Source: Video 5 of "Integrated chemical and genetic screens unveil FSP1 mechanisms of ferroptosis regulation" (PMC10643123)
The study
The authors mutate FSP1, a quinone-reducing enzyme that protects membranes from lipid peroxidation, and screen small molecules for effects on cells that depend on it. Pfa1 cells are immortalised mouse fibroblasts in which the Gpx4 gene can be deleted; without GPX4 their survival relies on the FSP1 they are made to express.

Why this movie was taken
It belongs to a set testing one screened compound, viFSP1, on cells carrying FSP1 from different species. Here Pfa1 Gpx4-knockout cells stably express wild-type rat FSP1 (the caption also says "from different organisms", apparently left over wording). One image was recorded, then viFSP1 was added to 10 µM; no protective drug is present. Single greyscale panel, Nanolive 3D Cell Explorer, 37 °C, 5% CO2. No dye is mentioned; this microscope is normally label-free, with brightness reflecting refractive index. One image every 5 min; printed clock (h:min) 00:00 to 07:25. Scale bar length not stated. Filmed once.

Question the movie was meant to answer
Does the appearance of cells relying on rat FSP1 change after viFSP1 is added, and if so how and when?

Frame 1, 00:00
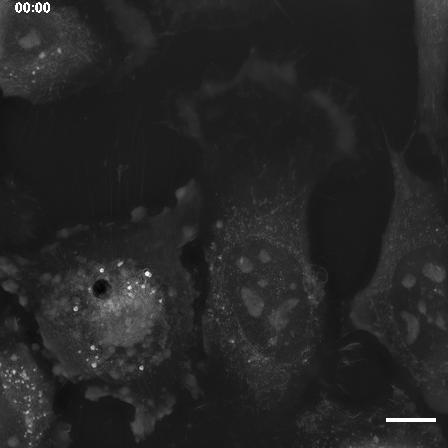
These fibroblasts lack GPX4, the enzyme that normally reduces lipid hydroperoxides in membranes, so they live on rat FSP1. From other work, FSP1 uses NAD(P)H to reduce ubiquinone and vitamin K to forms that trap lipid radicals, stopping the chain reaction of peroxidation in polyunsaturated phospholipids. With no protective drug present, blocking FSP1 should remove the main remaining brake and lead to ferroptosis, but only if viFSP1 acts on the rat enzyme. This image is the baseline taken before the compound.

Most cells look intact and adherent. The central fibroblast is spread flat, with a large nucleus holding several dense nucleoli, a cytoplasm full of fine granules and threads (probably mitochondria and other organelles), and a broad thin lamella ending in a ruffled, fringed margin. Its neighbour tapers into thin processes and also has clear nucleoli. Contrast here follows refractive index, so the brightest puncta are probably lipid droplets, though lysosomes are possible.

The cell to its left differs: its body is thick and dense, its edge carries many rounded blebs, and it holds one low-index vacuole. It may be stressed, or rounding or respreading; whichever it is, viFSP1 cannot be the cause, and it should not be counted as a response.

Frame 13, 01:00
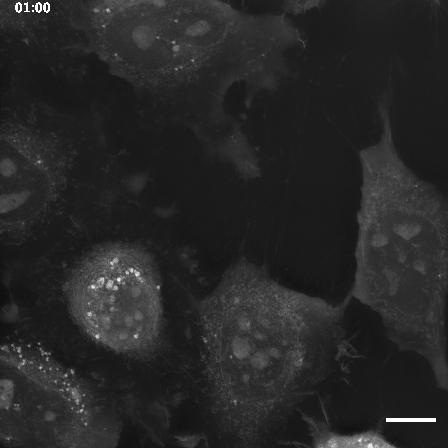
An hour after baseline, the fibroblasts are still moving and remodelling, with no clear sign of ferroptosis. None in view has ballooned into the pale, emptied form that membrane failure produces in ferroptotic cells elsewhere; nuclei and nucleoli stay distinct. Either rat FSP1 is still working, or lipid peroxides have not yet accumulated to a damaging level.

The central fibroblast stretched into a spindle, then between 00:50 and 01:00 lost its long front extension and pulled its nucleus rearward, becoming a compact polygon. Such speed suggests adhesion release and actomyosin recoil, possibly after contact with the lamella of the cell ahead of it.

The blebbed cell lost most of its blebs by 00:20 and its vacuole by 00:30, which weakens the idea that it was already dying. It then withdrew its lamella and rounded into a smooth, dense body, gathering its bright droplets beside the nucleus. Detachment, stress or approaching mitosis could explain this; its abnormal start rules out crediting viFSP1.

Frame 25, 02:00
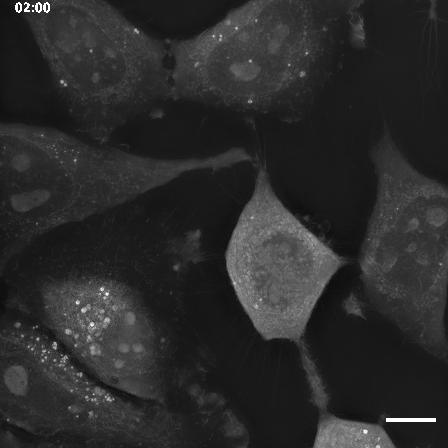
The fibroblasts still behave as living, motile cells two hours in, with none ballooned or emptied, so rat FSP1 inhibition, if it is occurring, has not yet produced visible membrane failure.

The central fibroblast re-extended into a long spindle by 01:20, then shortened. Between 01:50 and 02:00 it abruptly drew into a compact, dense, kite-shaped body, still tethered by thin retraction fibres. A fringed process also joins it to the dense cell at the lower edge; this broadens toward that neighbour, which already had a short stub there at 01:45, so it is probably the neighbour's own protrusion. The central cell's nucleoli, sharp at 01:10, blurred progressively and are now barely discernible, while the nucleus remains a darker area. Nucleolar disassembly with cortical contraction suggests entry into mitosis; early stress or nucleoli lifted out of focus by thickening are alternatives, and a metaphase plate would settle it.

The dense cell beside it was most compact around 01:30, then respread, scattering its droplets with nucleoli intact. It has neither detached nor divided, so the earlier suggestions of detachment or approaching mitosis now look wrong; its rounding was reversible.

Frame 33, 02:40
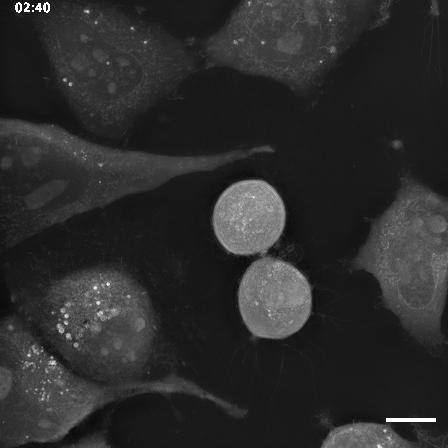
The central fibroblast has gone through mitosis and furrowed in two, which settles the earlier question: its contraction was mitotic rounding, not early damage. By 02:05 its nuclear area had given way to scattered dense clumps, probably condensed chromosomes, and by 02:15 these formed a rough band across the cell, consistent with metaphase. Two chromosome sets had separated by 02:20. A furrow cut between them by 02:25, presumably closed by an actomyosin ring, and by 02:35 two round daughters touched only at a narrow neck; whether abscission is complete cannot be seen. Their compact chromatin has since become less distinct, as expected when it decondenses and nuclei re-form.

Mitosis needs ATP, a working spindle and an intact membrane, so this cell was not yet failing, although that does not show that FSP1 remains active. The neighbours keep distinct nucleoli, and the lower-left cell, which also carries many bright droplets, has narrowed its lamella into a long process. None has ballooned, so ferroptosis is still not evident.

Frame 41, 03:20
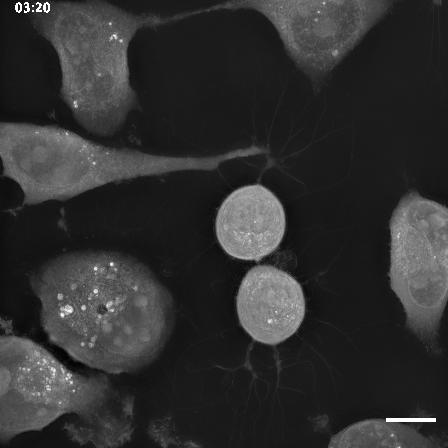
Several fibroblasts have now drawn in their spread margins within the same 40 minutes, the first change shared across the field. The lower-left cell lost its long process between 02:45 and 02:55, the right-hand cell pulled in its pointed corner around 03:00, and the left spindle cell and upper-left cell narrowed mostly after 03:05, the latter still joined to its neighbour by a thin strand. Adhesion loss with actomyosin contraction would explain this. It could be an early effect of viFSP1, but single cells retracted and recovered earlier, so persistence is the test.

The daughters stay round about 45 minutes after separating, though fibroblasts often respread by then. They are not inert: branched, thin processes have grown from their outer poles, probably exploratory protrusions building partly along retraction fibres.

The droplet-rich cell has enlarged a small low-index vacuole beside its nucleus, but its nucleoli remain distinct. No cell has ballooned or emptied, so membrane failure is still not visible.

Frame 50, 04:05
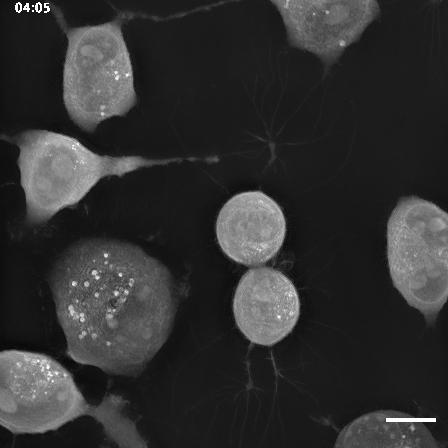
The shared retraction has persisted and deepened in most cells, so it now looks less like ordinary motility. The left spindle cell has drawn its cytoplasm into a compact, denser body: its long process held until about 03:40, then pulled back and thinned to a beaded thread by 04:05. The upper-left cell lost its lower lamella to an inward-curving edge by 03:35 and has become barrel-shaped, and the right-hand cell has smoothed into an oval. As their outlines shrank, the left and upper-left cells nearly doubled in refractive signal, so their contents were packed into smaller, thicker bodies. Weakened adhesion under actomyosin tension would do this. In the companion recording of the same cells given viFSP1 plus the lipid-radical trap liproxstatin-1, most cells stayed spread at this time, so lipid peroxidation after FSP1 inhibition is a plausible cause here.

The lower-left cell rounded and shed a small fragment from its tip by 03:45, yet pushed out a new lobe from about 03:50, so it can still protrude. The daughters remain round about 100 minutes after furrowing; in the companion recording, daughters respread within an hour. Their outer processes have thinned, and only a faint thread links the upper one to its cell, so their outgrowth has not led to respreading.

The droplet-rich cell stays broad, its nucleoli fainter, through thinning, focus or early swelling. No cell has clearly ballooned or emptied.

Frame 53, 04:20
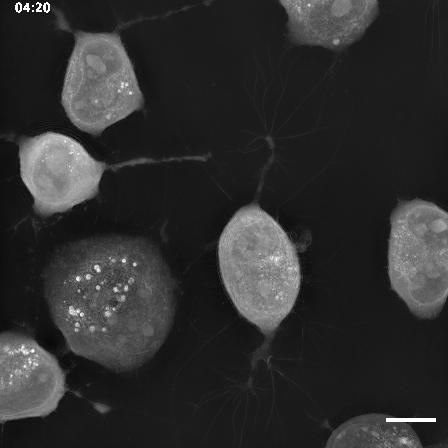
The two daughters have become one cell again: between 04:05 and 04:10 the boundary at their neck disappeared and an oval body took their place, which then changed little. This is most likely cytokinesis failure. The bridge left after furrowing probably stayed open without abscission, then lost its anchoring, so cortical tension pulled the two bodies together. Fusion or overlap is less likely, given the single smooth outline. Nucleus-like areas at both ends, with granules between them, suggest a binucleate cell. Peroxidation might have weakened the bridge, and two pairs of daughters in the companion recording with viFSP1 plus liproxstatin-1 respread as separate cells; but such failures also occur spontaneously, and one cell here against two there cannot decide it.

The upper process has thickened where it joins the merged cell, and the two lower ones have drawn together.

Elsewhere retraction continues: the left spindle cell's process narrowed to a strand by 04:15, and the lower-left cell withdrew its new lobe, leaving a beaded thread by 04:20. The droplet-rich cell remains broad, with faint nucleoli. No cell has clearly ruptured.

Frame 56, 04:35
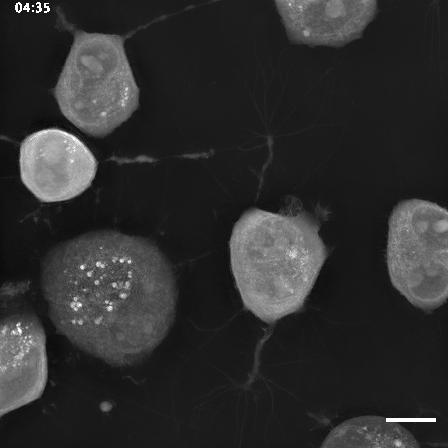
The re-merged central cell is rebuilding a migrating front, so its cytoskeleton still works after the failed division. From 04:25 it pushed a thin lobe from its flank, across the old division axis, and by 04:35 this was a broad lamella with ruffled tips, probably driven by actin assembly. Its granules stay clustered on that side, perhaps around the centrosomes and Golgi. The body shortened and widened, while the old polar processes thinned at their bases; the upper one is now barely attached, if at all.

The lower-left cell also turned, extending a ruffled lamella on its far side and leaving a rounded fragment of its old process behind. These two cells weaken my reading of a uniform, deepening retraction.

The left spindle cell did the opposite: it lost its lower anchors and rounded into a smooth, denser body with about a fifth less outline area than at 04:15, while its long process separated and stayed behind as a beaded strand. Such condensation is unlike ferroptotic ballooning. The droplet-rich cell remains pale and broad, with a rounder margin, perhaps from early swelling, but no rupture is evident.

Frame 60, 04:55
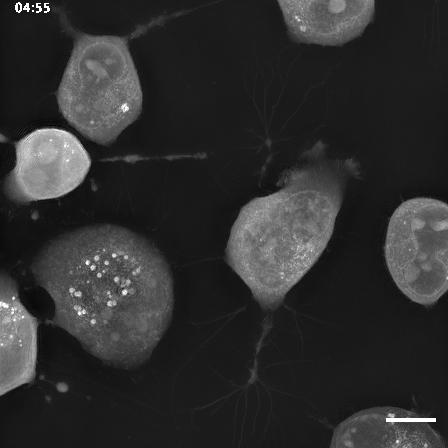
The fibroblasts now behave in two ways: the central cell recovers while its rounded neighbours begin to dilute. The central cell has become a directed, crawling cell again. Its lamella pushed out steadily from the flank, while a side protrusion present at 04:40 lost its connection by 04:45, so one front won. Actin assembly probably drives that front, with actomyosin drawing the body forward and tapering the rear. A sharply outlined nucleus now lies just behind the lamella, with the granules clustered behind it. A second nucleus toward the rear is plausible but less distinct.

The right-hand and upper-left cells stay rounded. Each has lost about a sixth of its refractive signal since its densest point (04:10 to 04:25), nuclei and nucleoli stand out more sharply, and the upper-left outline has grown by about a tenth. Water entry, perhaps with some loss of soluble material, would explain this. The droplet-rich cell did not pale over these 20 minutes, so the change belongs to those cells.

The left cell remains dense but pushed out a smooth lobe from about 04:45, so its condensation was not a terminal collapse. The droplet-rich cell also extended a lobe toward it. The cell at the lower edge contorted at 04:50, with nucleus and droplets in separate lobes, so its cortex can still contract. No rupture is visible nearly five hours in.

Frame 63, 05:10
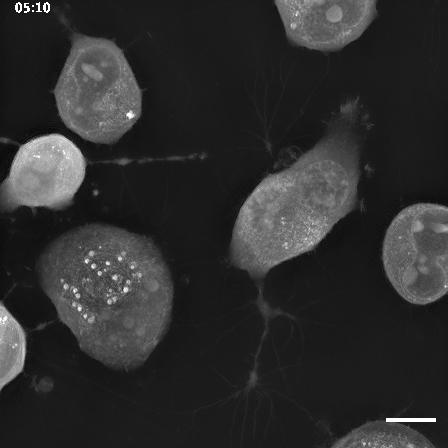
The central cell is still crawling. Its body and front nucleus have followed the lamella, which narrowed to a ruffled tip by 05:05, while the granules stayed beside and behind the nucleus. Actin assembly at the front and rear contraction probably drive this. The cluster of ring-like vesicles on its flank was not left by this movement: it has accompanied this cell since before the mitosis and lay beside the daughters' neck. The rear has drawn out into a branched tail. Dense patches in the rear half could be nucleoli of a second nucleus, but no envelope is clear.

The neighbours keep failing slowly. The right-hand cell has pulled in its last corner and paled further, about a quarter below its signal an hour earlier, with nucleoli sharp in a dark nucleus; the upper-left cell follows and lost most of its upper side process by 05:10. The lower-left cell withdrew, still tied to the droplet-rich cell by a thread.

The rounded fragment that the lower-left cell shed turned from dense to a pale sphere between 04:55 and 05:00, probably by taking up water as its membrane failed. Isolated fragments can do this without ferroptosis, and no whole cell has ruptured. Rounded bodies, probably nucleoli, are clearer in the droplet-rich cell, which argues against its dilution.

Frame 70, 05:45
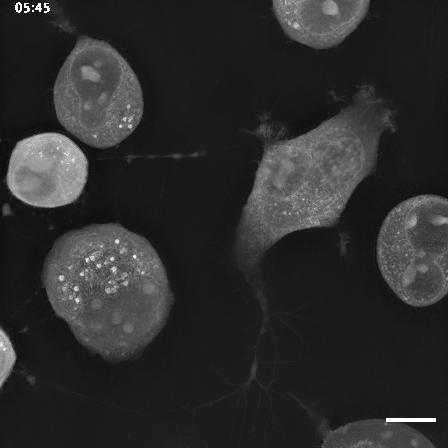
The central cell, the product of the failed division, is spreading on several fronts and now looks binucleate: a second paler area with dense, probably nucleolar patches has become clear beside the outlined nucleus. Its front lamella broadened to ruffled tips, and its far flank now curves inward between corner and tail, as expected when actomyosin pulls a free edge taut between adhesions. Its signal fell as its area grew, so its paling reflects spreading.

Most neighbours went the other way. The left cell withdrew its lower lobes by 05:30 and is now a smooth, dense ball, though slightly larger and about a tenth paler than at 04:35. The droplet-rich cell lost its side lobe and began to contract, becoming denser, with nucleoli still distinct.

The upper-left and right-hand cells paled further, to roughly 30 to 35% below their densest, while staying rounded. Their nuclei stand out darker against an increasingly granular cytoplasm, and the upper-left cell's bright cluster separated into individual droplets. Water entry with leakage of soluble material is the likeliest cause; mitochondrial fragmentation could add to the granularity. A general shift of focus or display is unlikely, because the droplet-rich cell grew denser at the same time. The shed fragment's swollen ball has collapsed, but no whole cell has ballooned.

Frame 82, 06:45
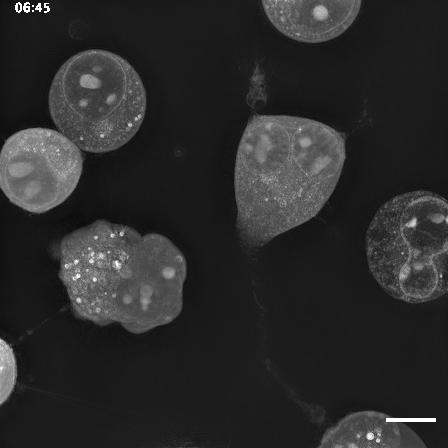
Membrane failure now looks probable in several fibroblasts. In the right-hand cell the slow paling sped up: between 05:55 and 06:25 its cytoplasm lost another third of its signal, its margin bulged outward, and separate granules were left around a sharply outlined, two-lobed nucleus; it then stopped changing. The upper-left cell lost its last anchor by about 06:00 and became a smooth sphere, its nucleus rounder, and the severed tether swelled into a pale sphere at 06:05. The upper-left cell's signal is now almost half its value at 04:25, although its outline has grown only about a fifth, so leakage of soluble material probably adds to water and ion entry, though height is not seen. In other work, peroxidised membranes lead to cation fluxes and swelling first, and to rupture later (PMC10987646, PMC11283900). viFSP1 acting on rat FSP1 is the likely cause, since cells in the companion recording with liproxstatin-1 neither dilute nor lose their nucleoli in this way.

The left dense cell has enlarged and paled by about a fifth since 05:45, so condensation preceded swelling.

The droplet-rich cell bulged from about 05:55 and then blebbed, and its nuclear side later bulged away from the droplets; shifting blebs suggest cortical contraction still works.

The central cell kept its front until about 06:35, then retracted it; two outlined nuclei now confirm binucleation.

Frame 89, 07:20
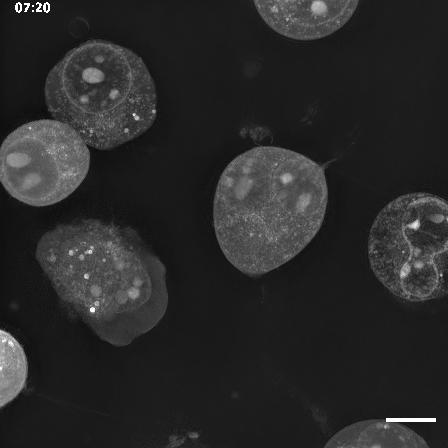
The fibroblasts are now failing across the field. The droplet-rich cell shows the late sequence best: at 06:50 to 06:55 it contorted violently, a constriction squeezing its nucleus and droplets into separate lobes, so actomyosin still had ATP to contract. At 06:55 a smooth, organelle-free cap first lifted around its nuclear side. By 07:00 the contortion had relaxed, and from 07:05 the cap was a broad bleb that stayed through 07:20. Fluid pressure has probably lifted membrane off a weakened cortex, while the granular cytoplasm paled.

The upper-left cell changed pace: from about 07:10 it developed pale, granule-poor bulges and its whole outline enlarged as its signal fell further, the clearest swelling so far. The left dense cell kept enlarging and paling, and its nucleus became rounder and more distinct. The central cell lost its tail attachment and filled out into a smooth oval; its area hardly changed while its signal fell by about an eighth from 06:45 to 07:15, so it too is probably starting to dilute. The right-hand cell, already dilute, barely changed, as expected of an end state.

This fits ferroptosis through inhibited rat FSP1, and the spread cells of the companion recording with liproxstatin-1 support it. Without a viability dye, death itself is not proven.

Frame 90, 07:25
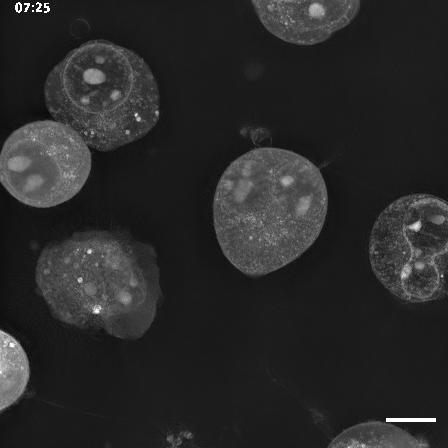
The droplet-rich fibroblast is still changing shape as its membrane fails. Its large bleb narrowed and lost its crisp rim, a notch opened beside the brightest droplets, now clumped together, and the granular body became broader and rounder. Residual contraction or leakage of the bleb's fluid could both shrink it, and these frames cannot separate them.

The cell at the upper edge has pushed out a new bulge, so blebbing is spreading to another cell, while the upper-left cell remains swollen and pale. The central cell keeps its smooth oval form and the right-hand cell its diluted one.

Over the whole movie, the cells moved and one entered mitosis for about three hours, then retracted and condensed unevenly until about 04:10 to 04:35. From then the rounded cells slowly diluted, the right-hand one fully by about 06:25, and broad blebs and swelling came after about 06:50. The companion recording with viFSP1 plus liproxstatin-1 keeps most cells spread for the same time. Together these suit delayed ferroptosis after viFSP1 inhibits rat FSP1, though each was filmed once and neither measures death.

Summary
Without GPX4, these fibroblasts depend on rat FSP1, which in other work regenerates radical-trapping quinols that stop lipid peroxidation (PMC9402432). For about three hours after viFSP1 was added, cells crawled and reshaped, and the central cell rounded, separated its chromosomes (02:20) and furrowed (02:25). Retraction was shared by 03:20 and packed most cells into dense bodies by 04:10 to 04:35. The daughters re-merged by 04:10, and the resulting cell crawled again from 04:25. Meanwhile the rounded neighbours began to dilute: the right-hand cell paled from about 04:10 and lost nearly two thirds of its refractive signal by 06:25; the upper-left cell followed from 04:25 and the left cell from 04:35. The central cell withdrew its front after 06:35. The droplet-rich cell contorted, and a broad bleb lifted at 06:55 to 07:05; the upper-left cell swelled and bulged from 07:10. Failing adhesion, then water and ion entry and leakage through peroxidised membranes, would explain this order, and in other work ion fluxes and swelling precede ferroptotic rupture (PMC10987646). The delay could be the time needed for lipid peroxides to build up. Peroxidation, permeability and death were not measured.

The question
Largely answered. Appearance clearly changes: spread, motile cells (00:00, 02:40) become mostly retracted and dense (04:05 to 04:35), then slowly paler with sharp nuclei (from 04:50), and finally diluted, swollen or blebbed (06:25 to 07:25). Sustained change begins around 03:20 to 04:05. Timing differs between cells: the central cell was still spreading at 05:45. The set's own control, the same cells with viFSP1 plus liproxstatin-1, keeps most cells spread to 07:25; two divisions there gave separate daughters that respread within an hour, and its one rounding, blebbing cell did not dilute. Human and mouse FSP1 cells with viFSP1 alone also round, condense, then pale around sharp nuclei. This makes lipid peroxidation the likely cause and supports viFSP1 acting on rat FSP1, unlike iFSP1 and icFSP1, which spared mouse FSP1 in other work (PMC10119282, PMC10338336). Limits remain: one recording per condition, few cells, one already blebbing at baseline, no death marker and no compound-free cells in the set, so a peroxidation-driving off-target effect is not excluded.

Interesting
1. The daughters re-merged at 04:05 to 04:10 into a cell with two nuclei by 06:45. Failed abscission is likely (fairly sure); a link to peroxidation is a guess, although two divisions under liproxstatin-1 did not fail. Label membrane, midbody and chromatin, and compare failure rates with and without viFSP1 or liproxstatin-1.

2. The left cell condensed until 04:35, then grew larger and paler with a clearer nucleus (07:25); mouse and human FSP1 cells show the same order. Volume loss may precede swelling, perhaps through ion efflux or contraction (sure of the sequence, unsure of cause). Measure cell volume and dry mass alongside a lipid-peroxidation probe, with ion-channel or myosin inhibitors.

3. Nuclei became darker and sharply outlined from about 04:50, well before bulging, while nucleoli stayed dense, and the upper-left nucleus rounded. The upper-left cell's summed signal fell by about a quarter by 06:45, so soluble material may leave gradually while nucleoli persist (sure of the appearance, unsure of mechanism, since cell height is unseen). Track a nuclear fluorescent protein, a lamin marker and a membrane-impermeant dye to order nuclear change against plasma-membrane leakage.

